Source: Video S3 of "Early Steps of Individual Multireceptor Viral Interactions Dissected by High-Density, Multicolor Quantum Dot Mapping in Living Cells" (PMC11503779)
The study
The authors label three membrane components of living human immature dendritic cells, grown from healthy donors' monocytes, with quantum dots of different colours: DC-SIGN (a receptor that binds viruses), CD44 (a transmembrane glycoprotein) and galectin-9 (Gal-9). They locate single dots in every frame and accumulate the positions into maps, to study the first contacts between virus-like particles and the cell.

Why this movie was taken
It is the raw Gal-9 channel of a three-colour example recording; the other channels are separate movies. Biotinylated recombinant human Gal-9 coupled to QD605 quantum dots was added to the cells and is shown in cyan. Labelling was at 30 nM, far denser than in usual single-particle tracking, but meant to keep individual dots resolvable. Single panel, live TIRF imaging (only fluorescence close to the coverslip is excited), 30 frames per second for 90 s. Scale bar 10 µm. No virus-like particles are mentioned for this recording.

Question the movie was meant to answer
Where is labelled Gal-9 on the membrane of a living dendritic cell, and how does it behave over time?

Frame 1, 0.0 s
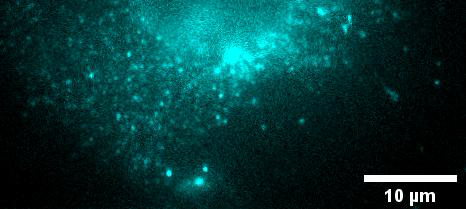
An immature dendritic cell is displaying added Gal-9 on the membrane it presses against the coverslip. Gal-9 is a soluble lectin with two sugar-binding domains joined by a linker. It has no membrane anchor, so it stays on the surface by gripping galactose-containing glycans on proteins and lipids, and by holding two at once it can crosslink them. In other work, Gal-9 associates with CD44 in monocyte-derived dendritic cells [PMC12456409] and has been proposed to link DC-SIGN to CD44 [PMC5532264]; neither link can be judged from this channel alone. Each quantum dot reports added recombinant Gal-9, not the cell's own pool, and the recording will test whether it roams, is held in place or gathers.

At the start, Gal-9 is already bound and unevenly spread. Many separate puncta, probably single dots or small groups, dot the broad adherent sheet, while a few brighter ones lie toward its edge, the outermost with a fan of haze beside it. A micrometre-scale patch of intense signal, partly at the display's ceiling, sits beside a diffuse glow that contains at least one compact spot. The patch could be crosslinked surface Gal-9 or endocytosed material just above the membrane; the glow is probably out-of-focus label from the thicker cell body. One frame cannot show which puncta are mobile.

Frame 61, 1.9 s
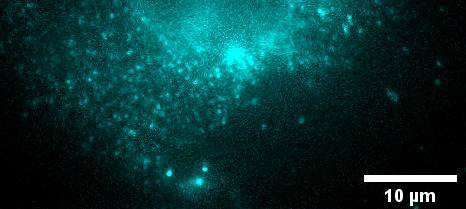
Gal-9 is moving across the adherent sheet, but slowly, while a few sites hold it still. A second after any moment, about half of the brighter puncta still have a punctum within 0.25 µm of their old place, where chance alone would give a tenth. Those that can be followed typically shift 0.15 to 0.2 µm in a second, an effective diffusion near 0.01 µm²/s. A membrane protein diffusing freely at 0.1 µm²/s would move about 0.6 µm, so most visible Gal-9 is probably slowed by the glycoproteins it grips, by crosslinking or by cortical actin. Quantum-dot blinking and rebinding also redraw the pattern, and faster Gal-9 may be missed because its paths are too brief.

The three bright spots near the sheet's edge hold their positions throughout, which also rules out drift of the whole cell. They may be crosslinked clusters, cytoskeleton-anchored complexes or dots stuck to the glass; the isolated steady spots beyond the dense sheet are equally ambiguous. The intense patch also persists with puncta changing around its fringe, but its centre is at the display's ceiling, so gain there could go unseen.

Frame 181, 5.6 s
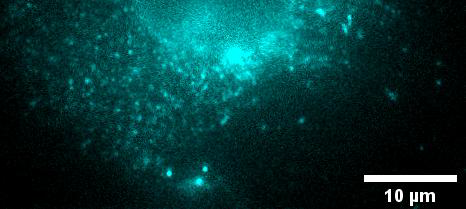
Gal-9 keeps rearranging in the sheet at different paces. At the slow rate typical here, near 0.01 µm²/s, a punctum should travel about 0.4 µm in this interval. One just outside the diffuse glow ends within about 0.1 µm of where it began, so it may be more strongly restrained, though one short path is weak evidence. At the sheet's inner margin, separate puncta give way by about 4 s to one bright, elongated spot while staying within roughly a micrometre. Slow puncta could come that close by chance, or Gal-9 could have joined their glycoproteins.

Gal-9 crosslinking several glycans, receptor tethering to cortical actin or trapping in an endocytic pit could each hold label. Quantum dots can also crosslink their targets, and successive dots could occupy the same site.

On the arm of membrane beyond the intense patch, label is strung in rows that point outward, probably along folds or retraction fibres, so membrane shape also places Gal-9. The edge spots and the patch persist without visible growth, giving no sign yet that mobile Gal-9 is draining into them.

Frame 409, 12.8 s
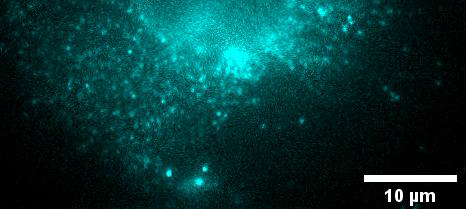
Gal-9 is still dividing between slow roaming and tighter detention. The punctum just outside the diffuse glow ends another 7 s within about 0.15 µm of its place, where the typical slow punctum here would wander about 0.5 µm. The group at the inner margin behaves differently: its elongated spot resolves into two or three puncta that regroup and separate again, all within roughly a micrometre or slightly more. That shows the puncta had not locked together rigidly; a cortical actin corral or loose Gal-9–glycan network could hold them near one another, but slow diffusion alone would disperse them little in this time.

Around 7 s, label at the glow's border draws out as a thin line 3 to 4 µm long, probably a membrane fold or the flank of the thicker cell body that brings Gal-9 into the excited layer.

Beyond the dense sheet, one outlying spot shifts between compact, elongated and two-part forms. That hints at label on a thin, dim membrane extension, although several blinking dots stuck to the glass could imitate it. Another outlying spot fades and returns in place, as a blinking dot would, so some apparent turnover in the sheet need not be movement. The edge spots and intense patch persist without visible growth.

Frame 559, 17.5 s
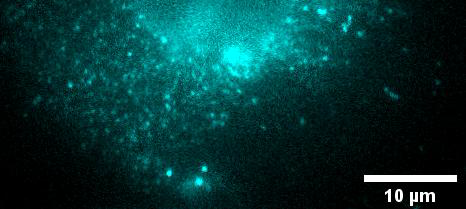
Gal-9 can keep close company for seconds without locking together. Below the intense patch, three puncta lie within about 1.5 µm at 12.8 s. Two of them draw to roughly a micrometre apart, then spread to about 1.4 µm by 17.5 s while the third weakens, so the group loosens but does not break up. Weak, multivalent lectin–glycan bonds or a leaky actin corral could keep such neighbours together; so could slow diffusion alone, which would carry each only about 0.4 µm in this time.

The inner-margin group is also loosening: its puncta lie roughly 1.5 µm apart at 16.7 s, and about four occupy the area at 17.5 s. It may therefore be a zone that dots enter and leave, rather than one enclosed set.

A punctum on the glow's border remains fixed from 13 s, making it the better candidate for a tether. The one just outside the glow now shifts about 0.3 µm, within what a typical slow punctum does. The edge spots and intense patch persist without visible growth.

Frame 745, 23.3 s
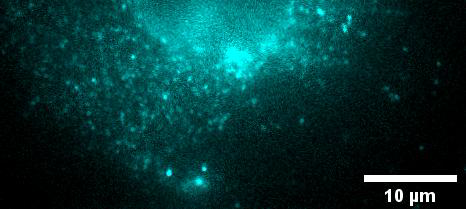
Gal-9 shows the same slow motion at several places within the adherent sheet. The punctum just outside the glow dims around 19.4 s and brightens again, so that dip was probably quantum-dot blinking rather than Gal-9 leaving; it ends about 0.45 µm from where it began, mostly moving after 20 s. Another punctum farther out keeps within about half a micrometre. Both are what slow diffusion near 0.01 µm²/s would give in 6 s, so neither needs a fixed tether. A third recurs at nearly one place until 21.4 s and then cannot be picked out; release from its glycans or a dark dot would look the same.

Two puncta about 1 µm apart blur at 20 s and give way to a single, compact spot between their former positions by 21.4 s, and it lasts to 23.3 s. Gal-9 may have crosslinked their glycoproteins, but loss of one dot while the other shifted is equally possible.

The punctum on the glow's border, the edge spots and the intense patch persist, and the inner-margin zone remains occupied as its puncta rearrange.

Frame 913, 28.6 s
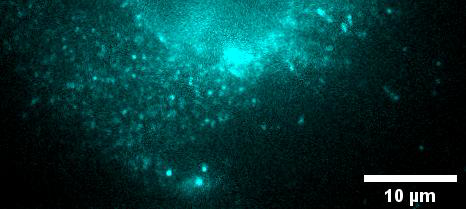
Some Gal-9 moves farther than its neighbours while remaining one compact complex. The spot that replaced two puncta can be followed with fair confidence: it blurs briefly around 25.9 s, then recurs as it creeps roughly 0.8 µm across the sheet in 5 s. That is somewhat beyond the 0.5 µm typical of slow puncta here, but within the spread of a random walk, so a crosslinked glycoprotein cluster drifting through the membrane explains it as well as transport would. Persistence for over 7 s makes a chance overlap less likely, but does not prove that two complexes joined.

The punctum just outside the glow shifts less than 0.2 µm meanwhile, so the creep is not whole-cell drift. Below the intense patch, one punctum recurs within about half a micrometre from 25.1 s, and a second appears intermittently 1.5 µm away. Gal-9 is thus again present near the earlier group's place; reuse of a cortical or glycan-rich site is possible, but passing slow puncta would look similar.

Among the outliers, one group still forms a short line, consistent with a thin membrane extension. The edge spots and patch persist without visible growth.

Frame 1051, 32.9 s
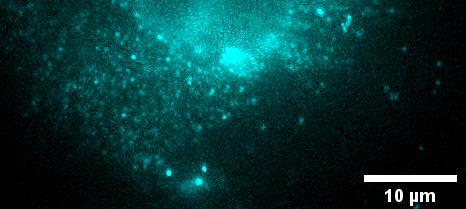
Gal-9 is staying at one point while its neighbours come and go at the sheet's inner margin. Four puncta about 1 µm apart form a short arc at 29.3 s. By 30.7 s only one stands out, and a punctum recurs within about half a micrometre of that place to 32.9 s. One dot on a Gal-9–glycan complex, or successive dots visiting one cortical site, would look the same.

Deeper in the sheet, a punctum appears at 30.7 s and stays within about 0.4 µm, perhaps newly arrived Gal-9 or a dark dot switching on. Another site just below the glow keeps its position but changes brightness and shape, as several blinking dots sharing one tether might.

The compact mid-sheet complex shifts about half a micrometre by 30.7 s, then all but stops, keeping within about 0.3 µm while its signal flickers and weakens toward 32.7 s. Such a change of pace could be recapture by actin or extra glycan bonds, though a random walk also has quiet stretches. The edge spots and intense patch persist without visible growth.

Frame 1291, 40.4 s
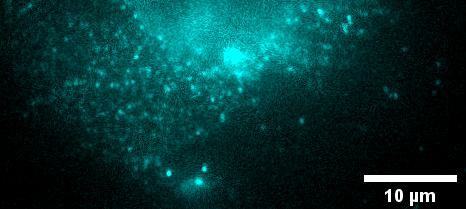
Gal-9 keeps drifting slowly across most of the adherent sheet, and the steadiest sites are hard to tell from slow movers. At the pace typical here a punctum would wander about 0.55 µm in 7.5 s; one on the glow's border and another just outside it each recur within about 0.4 µm, only slightly less. At the inner margin, a site dims at 36.6 to 37.9 s and is occupied again by 40.4 s, consistent either with blinking on one complex or with a new Gal-9 visiting the same site.

Two puncta nearer the inner margin end about 0.6 and 0.8 µm farther from the glow, one shifting mostly between 35.4 and 36.6 s. The edge spots argue against whole-cell drift. Slow diffusion would carry puncta about this far, as would hops between neighbouring cortical corrals; similar directions in two puncta cannot establish membrane flow.

The edge spots persist, but the intense patch now contracts: its brightest area falls by about a quarter around 37 to 40 s, while the sheet hardly changes. Gal-9 may be leaving or sinking deeper into the cell there, or the membrane may have lifted slightly.

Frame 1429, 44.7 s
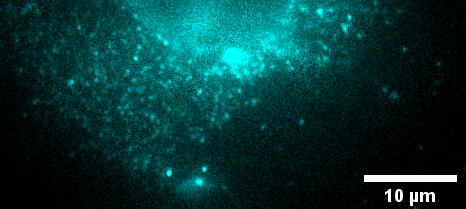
Gal-9 appears to pass between movement and capture. Partway from the sheet's middle toward the intense patch, one punctum blurs around 41.8 s, shifts roughly 0.7 µm by 43.3 s, then holds within about 0.1 µm to 44.7 s. A complex released from one cortical corral and caught in the next, or gaining extra glycan bonds, could do this; a second dot lighting up beside a darkened one would look similar. A neighbour about 1.5 µm away recurs in place, so the shift is not cell drift.

The long-held punctum just outside the glow still stays within about 0.2 µm. The tether at the glow's border looks less simple than I described: from 44.0 s it resolves into two puncta nearly 1 µm apart, so adjacent sites may be lit in turn. Elsewhere, a mid-sheet punctum lasts to 43.3 s, then fragments or dims beyond recognition.

The edge spots and intense patch persist without clear net growth.

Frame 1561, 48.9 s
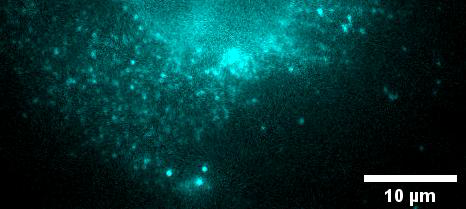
Gal-9 just outside the glow stirs again after a quiet spell. The long-lived punctum moves about 0.5 µm away from the glow by 48.9 s, mainly in small, same-direction steps after 46.1 s. It stays bright and recognisable and the edge spots stay put, so blinking between neighbouring dots or whole-cell drift is unlikely. It may ride on a slow crosslinked glycoprotein cluster or on moving cortical actin, but at the pace typical of puncta here a random walk would carry it about 0.4 µm in this time, so so short a run needs no transport.

The punctum that stopped below the patch in the last interval stays within about 0.3 µm for another 4 s, supporting a real hold, though it fades toward the end. A second site, about 2 µm away on its patch side, lights up by 46.1 s and is still occupied at 48.9 s; a third beside it persists to 48.2 s, then cannot be picked out. Gal-9 therefore lingers at several neighbouring sites below the patch, for differing times.

The inner-margin zone remains occupied as its puncta rearrange, and the patch shows no clear growth.

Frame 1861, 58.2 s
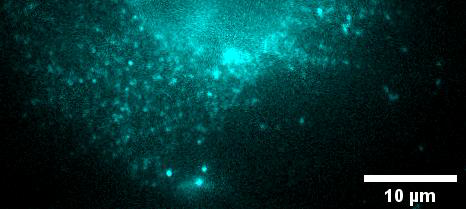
Gal-9 just outside the glow pauses after its move. The punctum that crept away from the glow by 48.9 s now stays within about 0.3 µm for 9 s, with no continued run, where a typical slow punctum here would wander about 0.6 µm. This weakens the idea of sustained actin-driven transport. It fits a complex settling in another corral or glycan cluster, or simply a quiet stretch of slow diffusion.

Nearer mid-sheet, a bright punctum seen at 52.0 s can probably be followed to 58.2 s as it shifts nearly 1 µm toward the patch and glow. Slow glycoprotein-bound Gal-9 would move this way, though substitution by neighbouring dots is possible.

Inside the glow, one compact spot stays within about 0.2 µm throughout, far steadier than Gal-9 in the sheet, so it is perhaps anchored beneath the cell body or held in a near-membrane endosome. Another punctum, between the sheet and the edge spots, recurs within about half a micrometre from 50.4 s, which slow diffusion could also give.

The edge spots and intense patch persist without clear growth.

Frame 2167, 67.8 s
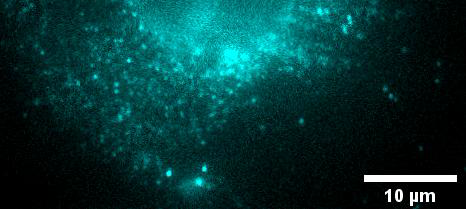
Gal-9 sites are going dark at different times while the rest of the sheet keeps reshuffling. The punctum just outside the glow stays within about 0.4 µm for another 10 s, a little less than the 0.6 µm typical of slow puncta here. It dims around 61.5 to 62.5 s, shifts slightly and recovers, which fits blinking on a lasting complex and again shows no sustained transport.

A mid-sheet punctum recurs within about 0.7 µm until 66.2 s, then is hard to pick out. Nearer the intense patch, a bright site holds until 64.6 s, but by 67.8 s its compact signal has given way to a diffuse haze. Unbinding glycans, escape from a cortical corral, internalisation or a dark dot could each end these signals; no departing punctum is resolved. About 2 µm from that bright site, another punctum dims from 63.0 s and is back by 66.2 s, so disappearance alone does not show release.

The spot within the glow stays within about 0.25 µm, supporting real anchoring or endosomal retention. The edge spots and patch persist without clear growth.

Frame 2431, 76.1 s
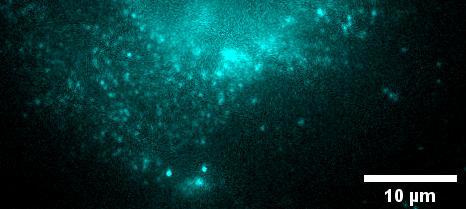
Gal-9 just outside the glow reverses course. The long-lived punctum moves about 0.6 µm along the glow's flank, with its quickest half-micrometre between 72 and 74 s, then pauses. It is heading back the way it came, against its move of 46 to 49 s. The edge spots and the spot within the glow keep their places, so this is not cell drift. A reversal with no sustained run fits a crosslinked Gal-9–glycoprotein complex wandering by slow diffusion, perhaps with stops in cortical corrals, better than steady actin-driven transport.

Between the glow and the edge spots, several puncta keep rearranging within a zone about 1.5 µm across, dispersing partly around 73 s and filling in again by 76.1 s. That suggests repeated, leaky capture, although blinking and slow puncta wandering through contribute.

The edge spot farthest out weakens only slightly after 73.3 s and keeps its place and the fan of haze that has been beside it from the start; a few dots going dark would be enough. The intense patch persists without clear growth.

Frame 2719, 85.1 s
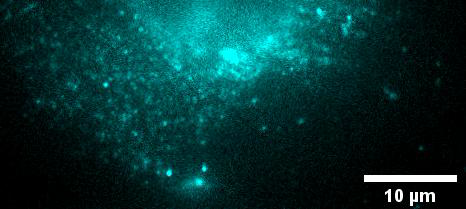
Gal-9 just outside the glow edges about 0.4 µm farther, again away from the glow. Most of this shift comes in small steps between 77.6 and 82.1 s, followed by a near-pause; its signal is weaker than before. Slow diffusion near 0.01 µm²/s would typically carry it about 0.6 µm in 9 s, so the creep needs no special release. A neighbour 2 to 3 µm away stays within roughly 0.2 µm until 84 s, then dims at 85.1 s, so the two do not drift together as the cell would. Local differences in glycan or cortical binding could explain that, but so could independent random walks.

A mid-sheet punctum keeps within about half a micrometre and roughly doubles in brightness by 85.1 s, perhaps from a second dot joining or from blinking. Below the intense patch, a compact site smears at 83.6 s and becomes haze by 85.1 s; Gal-9 could be dispersing or lifting from the coverslip with its membrane. One outlying pair similarly blurs in place.

The edge spots hold position, including the outermost, with its haze. The patch shows no growth, and its brightest area stays smaller than in the first half-minute, giving no visible sign that roaming Gal-9 accumulates there.

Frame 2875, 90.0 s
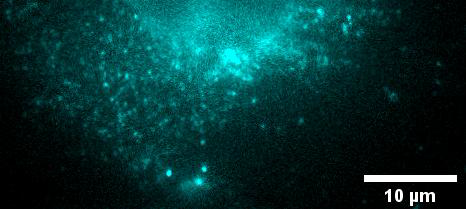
Gal-9 ends the recording as it began, wandering slowly across most of the adherent sheet while a minority stays nearly still. Two puncta along the glow's flank keep within about 0.2 µm for the full 5 s, where slow diffusion near 0.01 µm²/s would typically carry them about 0.45 µm. At the glow's border, one site fades from 87 to 88.4 s, then partly recovers at the same place by 89.2 s; blinking on a lasting tether or recapture at one cortical or glycan-rich site would both do this. A neighbour about 1.5 µm away holds until 88.4 s, then cannot be picked out.

Below the intense patch, a punctum is present from 88.4 s near where label had turned to haze, so that loss need not mean the membrane had lifted for good.

The mid-sheet punctum, the spot within the glow and the edge spots keep their places. The patch ends with a brightest area about a quarter to a third smaller than at the start, while the sheet loses only about 4% of its signal. Over 90 s this membrane shows slow Gal-9 motion with local holds, and no visible collection at the patch.

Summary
Gal-9 is a soluble lectin that stays on the dendritic cell by gripping glycans on membrane proteins and lipids, so its motion reports the motion of whatever it binds. At 0.0 s, added Gal-9 already covered the adherent membrane, with an intense patch beside a diffuse glow. From the first seconds to the end, puncta that could be followed moved slowly, typically 0.1 to 0.2 µm in a second, an effective diffusion near 0.01 µm²/s. The sheet's pattern took about 3 s to become half redrawn, while the edge spots stayed fixed throughout.

Puncta met and parted within micrometre-sized areas, as at the inner margin (4 to 13 s) and below the patch (12.8 to 17.5 s). One compact complex crept about 0.8 µm between 23.3 and 28.6 s, then slowed. One punctum just outside the glow could be followed for all 90 s: it moved away from the glow at 46 to 49 s, paused, and went back along the glow's flank at 67 to 76 s. Several sites dimmed and relit in place.

The patch's brightest area shrank by about a quarter around 37 to 40 s and did not recover. Weak multivalent glycan bonds and cortical actin probably slow Gal-9, but neither is visible here.

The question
The movie answers this partly. Labelled Gal-9 lies across the adherent membrane as scattered puncta, with a dense patch, a few bright edge spots, outward rows on the arm beyond the patch (clear at 5.6 s and lasting) and some label beyond the main sheet. Most bright sheet puncta wander slowly. Keeping within half a micrometre for 5 to 8 s is therefore ordinary; the edge spots and the spot inside the glow, steady to within about 0.2 µm for tens of seconds, are the clearest holds.

Fast Gal-9 may be missed, and residence times and binding partners cannot be read. Blinking and dot replacement break paths, fixed outliers may be stuck to glass, and the patch, partly at the display's ceiling, may include label above the membrane.

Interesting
First, the 90 s punctum's mean squared displacement rises roughly in proportion to time up to 20 s, at about 0.006 µm²/s, and its direction reverses. I am fairly sure of the path. One path cannot exclude corral hops, but slow diffusion is enough. Tracking all frames before and after latrunculin or lactose would separate actin confinement from glycan binding.

Second, some sites seem to be reoccupied: an inner-margin site relit by 40.4 s and one at the glow's border by 89.2 s. Reusable traps, such as glycan-rich patches or endocytic pits, are possible, but blinking is equally plausible. Labelling Gal-9 with two dot colours and imaging clathrin would test whether different molecules visit the same site.

Third, the patch dims without feeding the sheet. The companion recordings of DC-SIGN and CD44 on this cell are also brightest near the same place, so it is probably a shared membrane fold or endosomal region rather than a Gal-9-only lattice, unless signal leaks between channels. The outermost edge spot is likewise bright in both, but the two other edge spots are not, so those may be Gal-9 aggregates or dots on the glass. A surface quencher or endosomal marker would locate the patch.

